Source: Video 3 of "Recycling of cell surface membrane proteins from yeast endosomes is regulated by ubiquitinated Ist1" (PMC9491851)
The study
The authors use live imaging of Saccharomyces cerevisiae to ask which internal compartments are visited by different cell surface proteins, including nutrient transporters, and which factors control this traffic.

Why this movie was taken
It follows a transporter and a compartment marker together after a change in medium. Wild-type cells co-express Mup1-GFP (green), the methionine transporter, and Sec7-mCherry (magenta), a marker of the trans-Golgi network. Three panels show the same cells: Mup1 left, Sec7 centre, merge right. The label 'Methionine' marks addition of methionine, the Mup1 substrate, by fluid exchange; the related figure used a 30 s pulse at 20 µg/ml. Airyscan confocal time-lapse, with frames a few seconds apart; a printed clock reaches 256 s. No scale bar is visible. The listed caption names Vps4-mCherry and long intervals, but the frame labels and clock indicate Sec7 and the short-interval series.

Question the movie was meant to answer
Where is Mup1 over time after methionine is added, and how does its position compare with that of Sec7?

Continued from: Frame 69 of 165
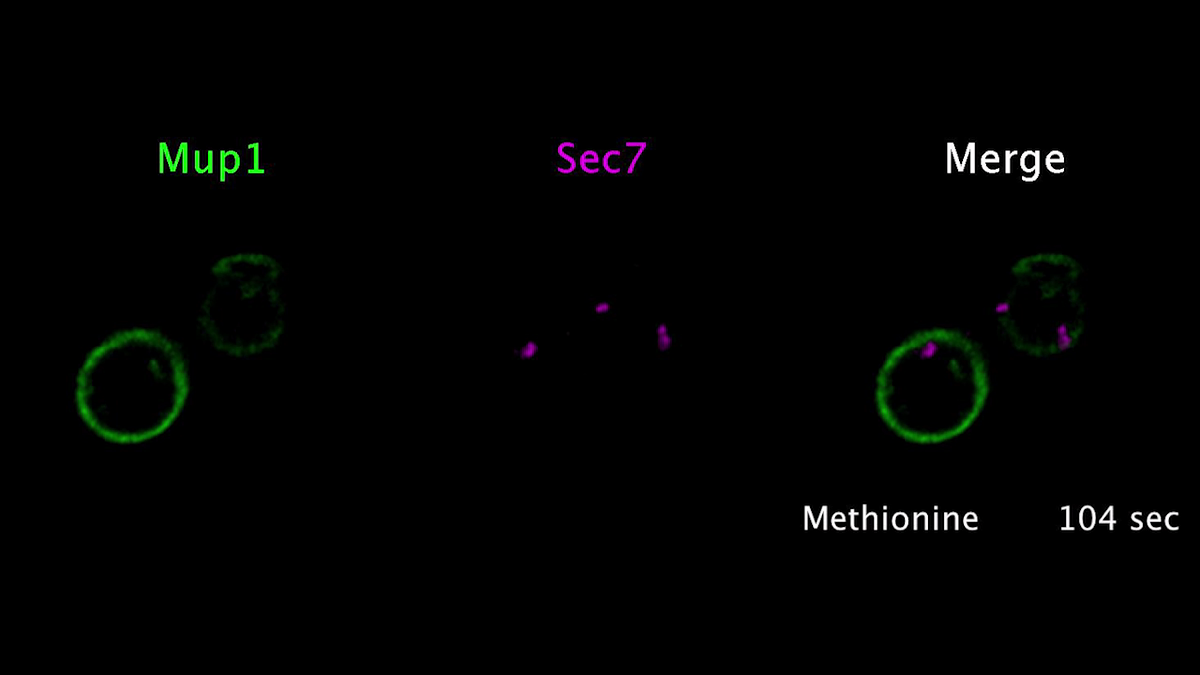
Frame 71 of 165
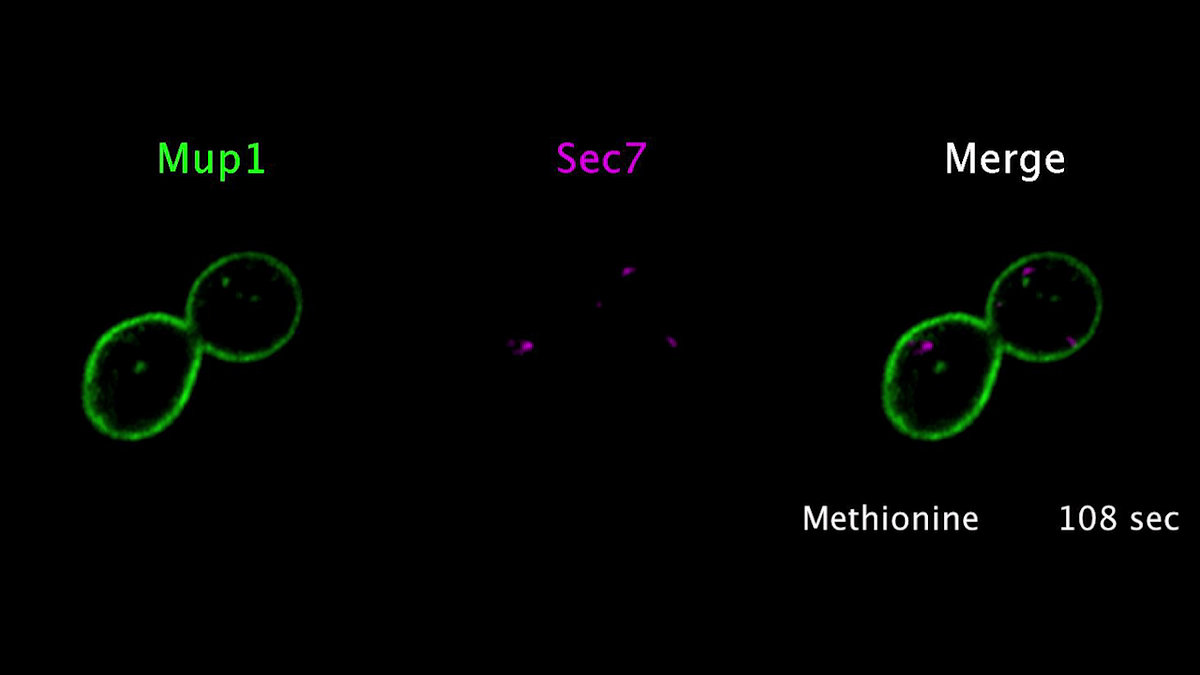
Mup1 remains mostly at the plasma membrane at 108 s, with a smaller share in discrete internal compartments, so delivery from surface to endosomes is still partial. Both cells regain full, continuous rims and their neck within 4 s. This confirms that the rounder cell's dim, broken outline was refocusing or movement, not surface clearance.

The larger cell again shows one strong Mup1 punctum, probably the endosome that persisted through 96 s, though the 104 s gap prevents certain tracking. The rounder cell has three, consistent with its earlier cluster. The dark interiors still argue against vacuolar filling.

The larger cell's punctum is well apart from its Sec7 cluster, which lies nearer the membrane. In the rounder cell, one Mup1 punctum sits against a Sec7 element, but the two remain resolvable, again suggesting neighbouring compartments. A tiny Sec7 spot near the neck side looks slightly mixed with Mup1, but it is too faint and too close to the rim to show cargo entering the trans-Golgi network.

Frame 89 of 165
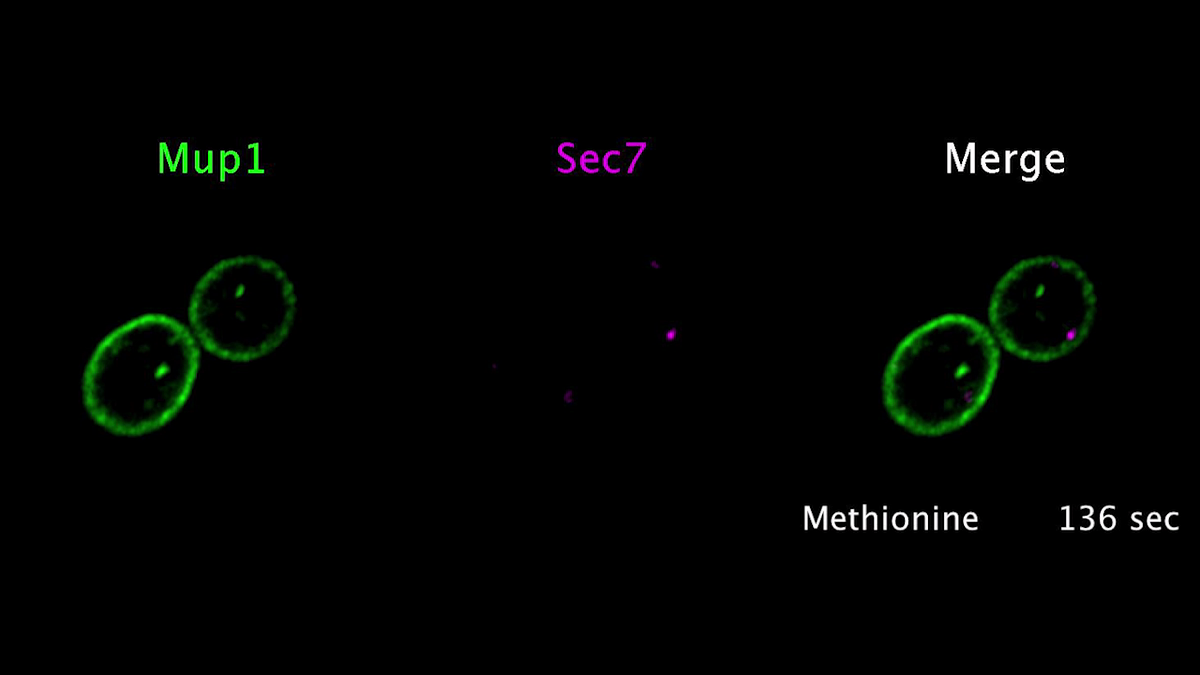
Mup1 remains split between a large surface pool and a few endosomes, with no surface clearance or vacuolar filling by 136 s. The larger cell's strong punctum comes and goes with the depth of the section: it is bright at 120, 128 and 136 s, when that cell's outline is slightly smaller and its rim thicker, and the interior is nearly empty at 124 s, when the outline widens. The endosome therefore probably keeps its cargo and sits away from mid-cell, rather than emptying and reloading within seconds. At 132 s the wide outline returns yet still contains a bright punctum, so loaded endosomes lie at more than one depth and none can be followed with certainty. At 120 s the punctum has a thin tail, possibly a tubule or a string of small carriers. The rounder cell keeps a shifting group of one to several puncta, almost out of view at 128 s.

The larger cell's Sec7 compartment stays near the membrane from 108 to 124 s without visibly gaining a Mup1 punctum, though rim signal could hide a little. At 136 s, its strongest Mup1 punctum is separate from a faint Sec7 element nearby, again favouring distinct compartments. Sec7 is almost absent from both cells at 132 s, then returns; such simultaneous loss suggests refocusing, so that moment is weak evidence of bypass.

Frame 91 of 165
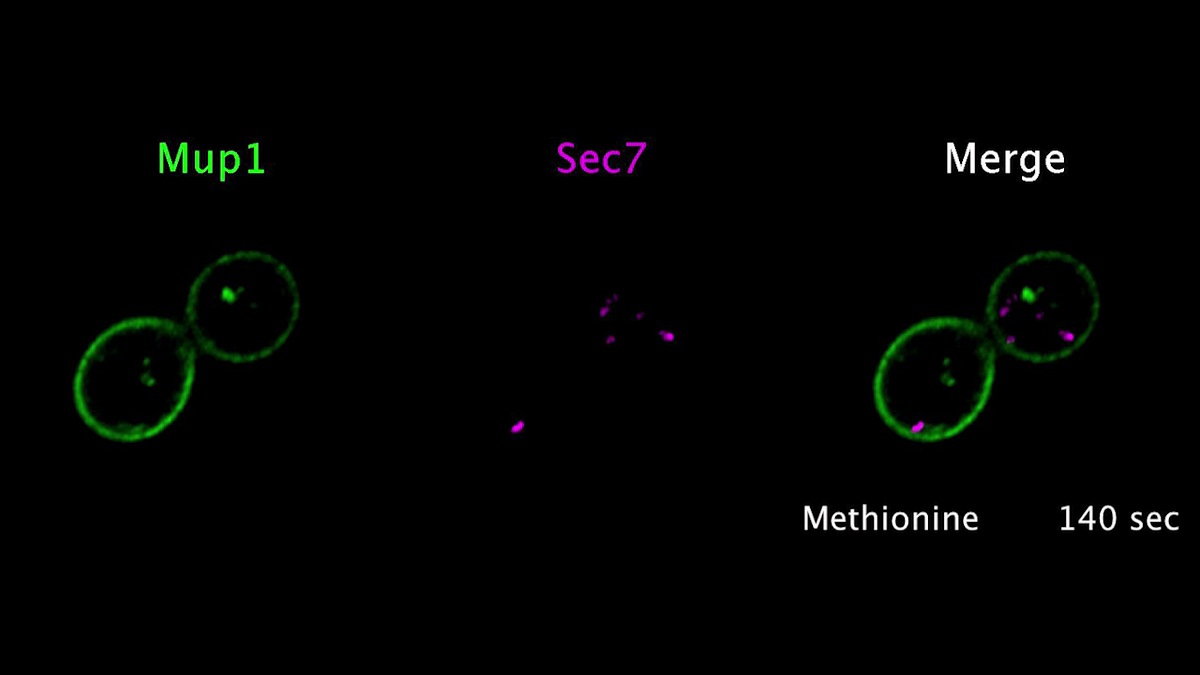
Mup1 is still divided between the surface and a few endosomes at 140 s, and the two cells' endosomes change in opposite ways. In the rounder cell the main punctum looks larger and brighter, with a small companion beside it. Fusion with incoming carriers could do this, or the companion could be a tubule, but 4 s cannot separate either from an endosome coming into better focus. The larger cell's strong punctum gives way to a weaker group, as it also faded at 124 s when the section widened. Both outlines are again thinner and wider, suggesting a section nearer mid-cell, so refocusing explains that dimming better than cargo loss, and the rounder cell's dimmer rim is not evidence of surface clearance.

With both markers well represented in the rounder cell, this is a more useful comparison than 132 s. Several Sec7 elements lie toward the neck, one very near the bright Mup1 punctum, yet none visibly overlaps it. The larger cell's Sec7 element sits by the membrane, far from its Mup1 group. This again favours separate compartments, without excluding brief transfer.

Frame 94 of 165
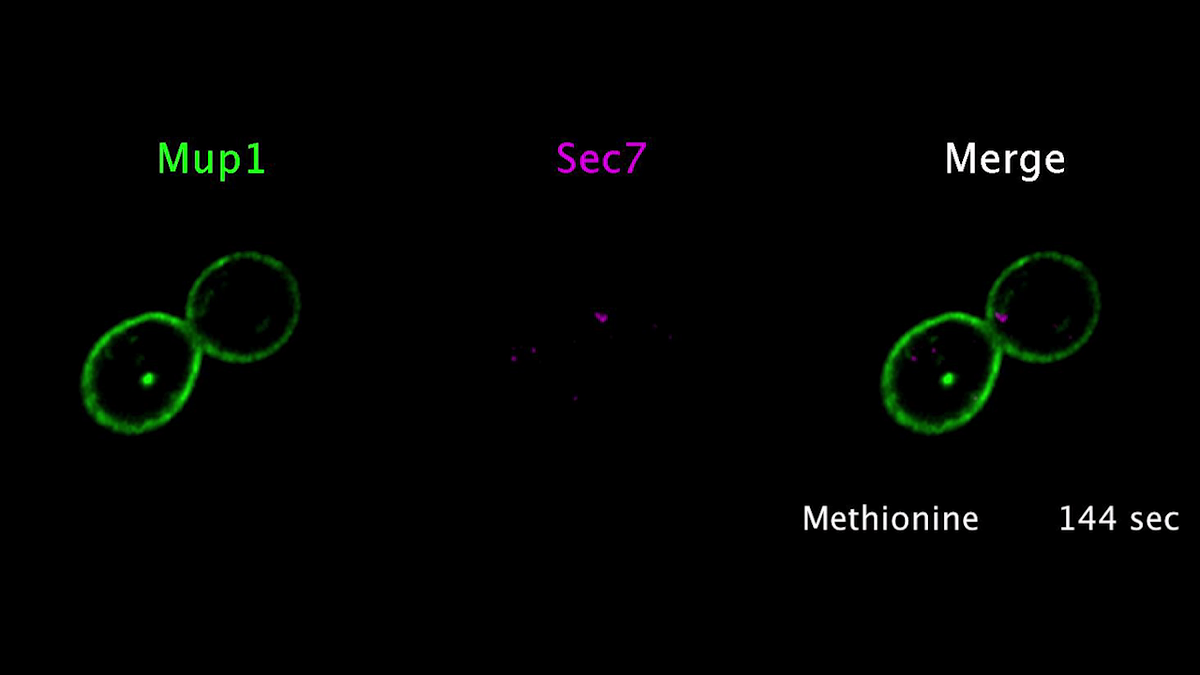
The endosomal Mup1 pool is still small at 144 s, and the two cells' bright endosomes have swapped prominence. The larger cell again has a strong, compact punctum close to where its weaker group lay at 140 s, and its outline is again smaller with a thicker rim, as at 128 and 136 s. Strong, weak and strong again within 8 s therefore follows the depth of the section better than any loss and reloading of cargo, although fusion of the small group cannot be ruled out. The rounder cell's large punctum is gone, leaving faint streaks that could be tubules or fast-moving carriers. Its brightness at 140 s is therefore weak evidence for fusion. Both cells keep continuous surface rims and dark interiors, so surface clearance and vacuolar filling remain undetected.

The larger cell's bright Mup1 punctum carries no detectable Sec7, and two small Sec7 elements lie well away from it. In the rounder cell, a Sec7 structure near the neck borders a faint Mup1 streak, but the nearby rim makes shared membrane uncertain. The Sec7 elements have rearranged in both cells, probably through movement and refocusing.

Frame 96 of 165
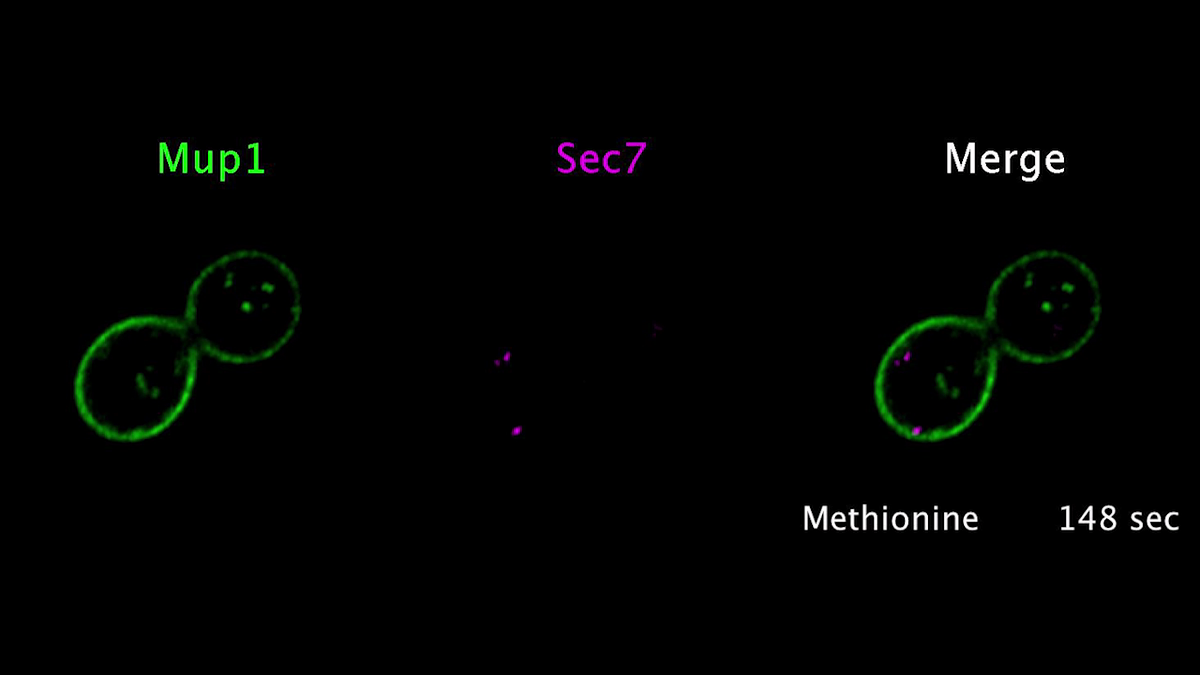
Mup1's endosomal pool now shows up as several small compartments in the rounder cell, while the larger cell's single strong punctum gives way to a dimmer, elongated element with smaller neighbours close by. The endosome could have been drawn out into a tubule or split, but the larger cell's outline has widened and its neck opened, as at 124 and 140 s, when the same dimming occurred. A changed section is therefore likelier. The rounder cell's four or five puncta replace faint streaks, too fast for fresh endocytosis to have built them all. The surface pool remains dominant, and neither interior fills.

Sec7 was recorded well in the larger cell, where a pair persists near the membrane, well away from the Mup1 group. A brighter Sec7 element overlaps the inner rim, where surface Mup1 prevents any conclusion about shared membrane. The rounder cell's Mup1 puncta lack detectable Sec7, but its Sec7 is so faint here that this adds only modest support for separate endosomes.

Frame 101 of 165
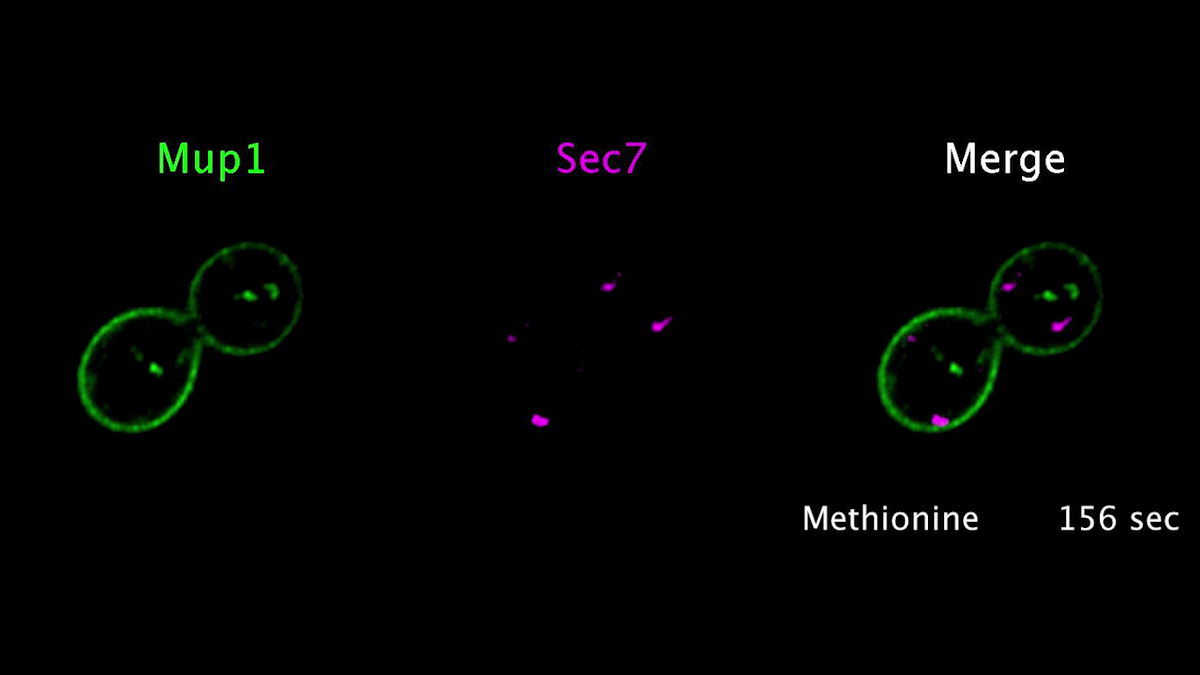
The endosomes keep their Mup1 while rearranging within seconds. The larger cell's dim, elongated group gives way to a strong, compact punctum by 152 s that remains at 156 s. Its outline stays as wide as at 148 s, so this time the endosome itself probably moved into the section or became more compact, and lasting cargo loss is excluded. In the rounder cell, several puncta become two larger irregular ones, one with a short tail and one curved. Fusion or clustering could produce these shapes, but one punctum near the membrane simply leaves view. Surface Mup1 still dominates, with no vacuolar filling.

The larger cell's Sec7 element by the membrane enlarges over these 8 s, possibly through Sec7 recruitment, though refocusing could contribute. At 152 s it projects beyond the Mup1 rim, probably reflecting cell movement between channel exposures, so fine overlaps are unreliable. By 156 s, both markers are strong in both cells, and the bright Mup1 endosomes lie well clear of Sec7, giving one of the better snapshots for separate compartments.

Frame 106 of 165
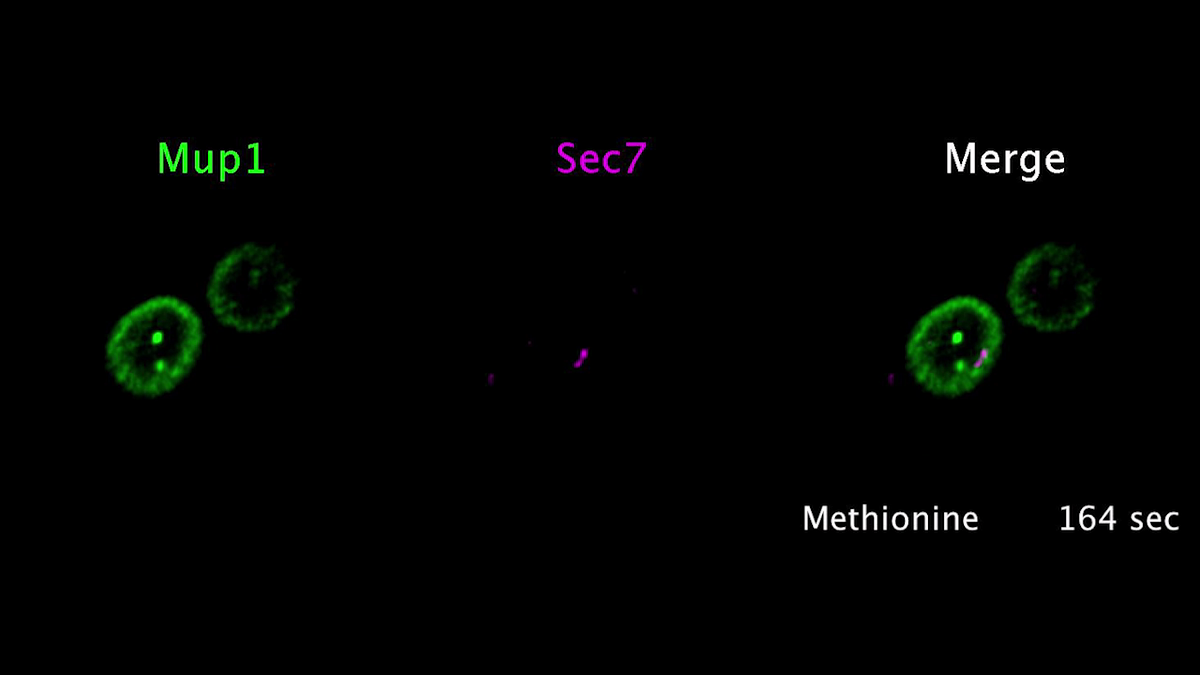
The endosomal Mup1 pool appears to be spread through the depth of the larger cell, since a different section also contains loaded compartments. Its compact punctum persists at 160 s, with fainter companions. By 164 s both cells have smaller, separated outlines and broad, grainy rims, as expected nearer the cell cap, yet the larger cell still shows one strong punctum and a second below it. These may be the same endosomes or others at this level. The thickened rim is obliquely cut plasma membrane, so it does not show Mup1 massing beneath the surface.

The larger cell's membrane-side Sec7 element vanishes by 160 s while its Mup1 outline barely changes, so its earlier enlargement is weak evidence for Sec7 recruitment. At 164 s an elongated Sec7 element overlaps the Mup1 rim, but another Sec7 spot falls outside that outline, suggesting the channels sampled different depths. The overlap therefore cannot show trans-Golgi entry. Both Mup1 puncta lack detectable Sec7, adding only modest support for separate compartments.

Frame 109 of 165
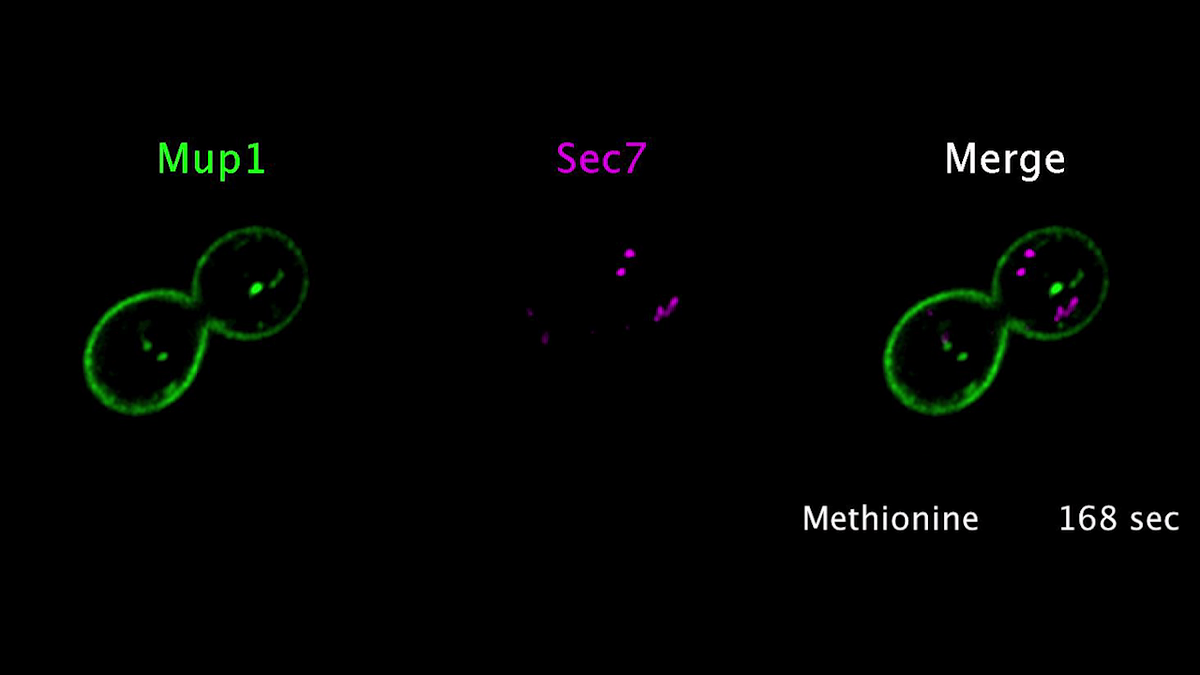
Mup1 occupies endosomes in both cells at 168 s while its surface pool stays dominant, so delivery inward remains partial. The wide neck and thin, continuous rims return within 4 s, confirming that the separated, grainy outlines were a section nearer the cell caps. The rounder cell now shows a strong punctum beside a short, elongated Mup1 element, possibly a tubule or a row of small carriers. They probably came into view with this deeper section rather than filling anew. The larger cell has two weaker puncta, one with a faint tail. Both interiors are otherwise dark, so there is still no vacuolar filling.

Sec7 is well represented in the rounder cell, where two spots and an elongated structure lie near the bright endosome yet remain resolvable from it, again favouring separate compartments. The larger cell is less clear: a faint Sec7 element abuts the tailed Mup1 punctum and may slightly overlap the tail. This could be brief contact or transfer with the trans-Golgi network, but one weak signal cannot separate that from chance proximity.

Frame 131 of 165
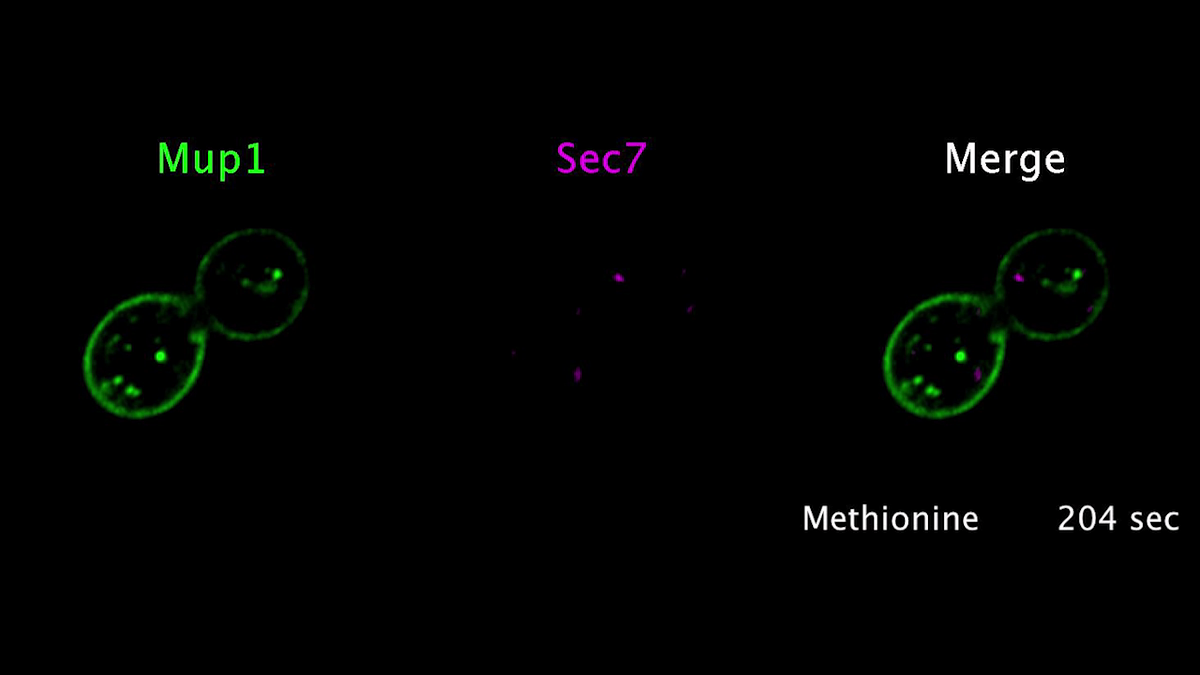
Mup1 now builds up in endosomes of both cells while their surface rims dim, the strongest sign so far of continuing delivery inward. The larger cell's two puncta at 168 s become about five by 176 s, fluctuate, and reach about half a dozen of mixed brightness by 204 s, with a group near the side away from the neighbour. Outlines and neck stay nearly constant, yet the internal share of the larger cell's in-section Mup1 rises from under a tenth to about a fifth, and in the rounder cell it reaches a quarter to a third. Between 172 and 204 s the rims dim by about 17% in the larger cell and 24% in the rounder one. Bleaching probably contributes to the dimming, but it cannot brighten the interior. The rounder cell's punctum and elongated element align into one elongated structure by 184 s, then become compact, lobed and finally more dispersed. That suggests clustering or a flexible tubular endosome rather than stable fusion. No vacuole fills.

The Sec7 contact at 168 s is resolved as separation by 172 s. At 176 s, faint Mup1 covers a bright Sec7 element in the larger cell, beside a brighter Mup1 punctum without Sec7, and at 184 s a small Sec7 spot sits on a Mup1 tail. Brief passage or exchange therefore remains possible for small amounts of cargo, but the bright endosomes never visibly acquire Sec7. The near-absence of Sec7 in the larger cell at 192 s limits that comparison.

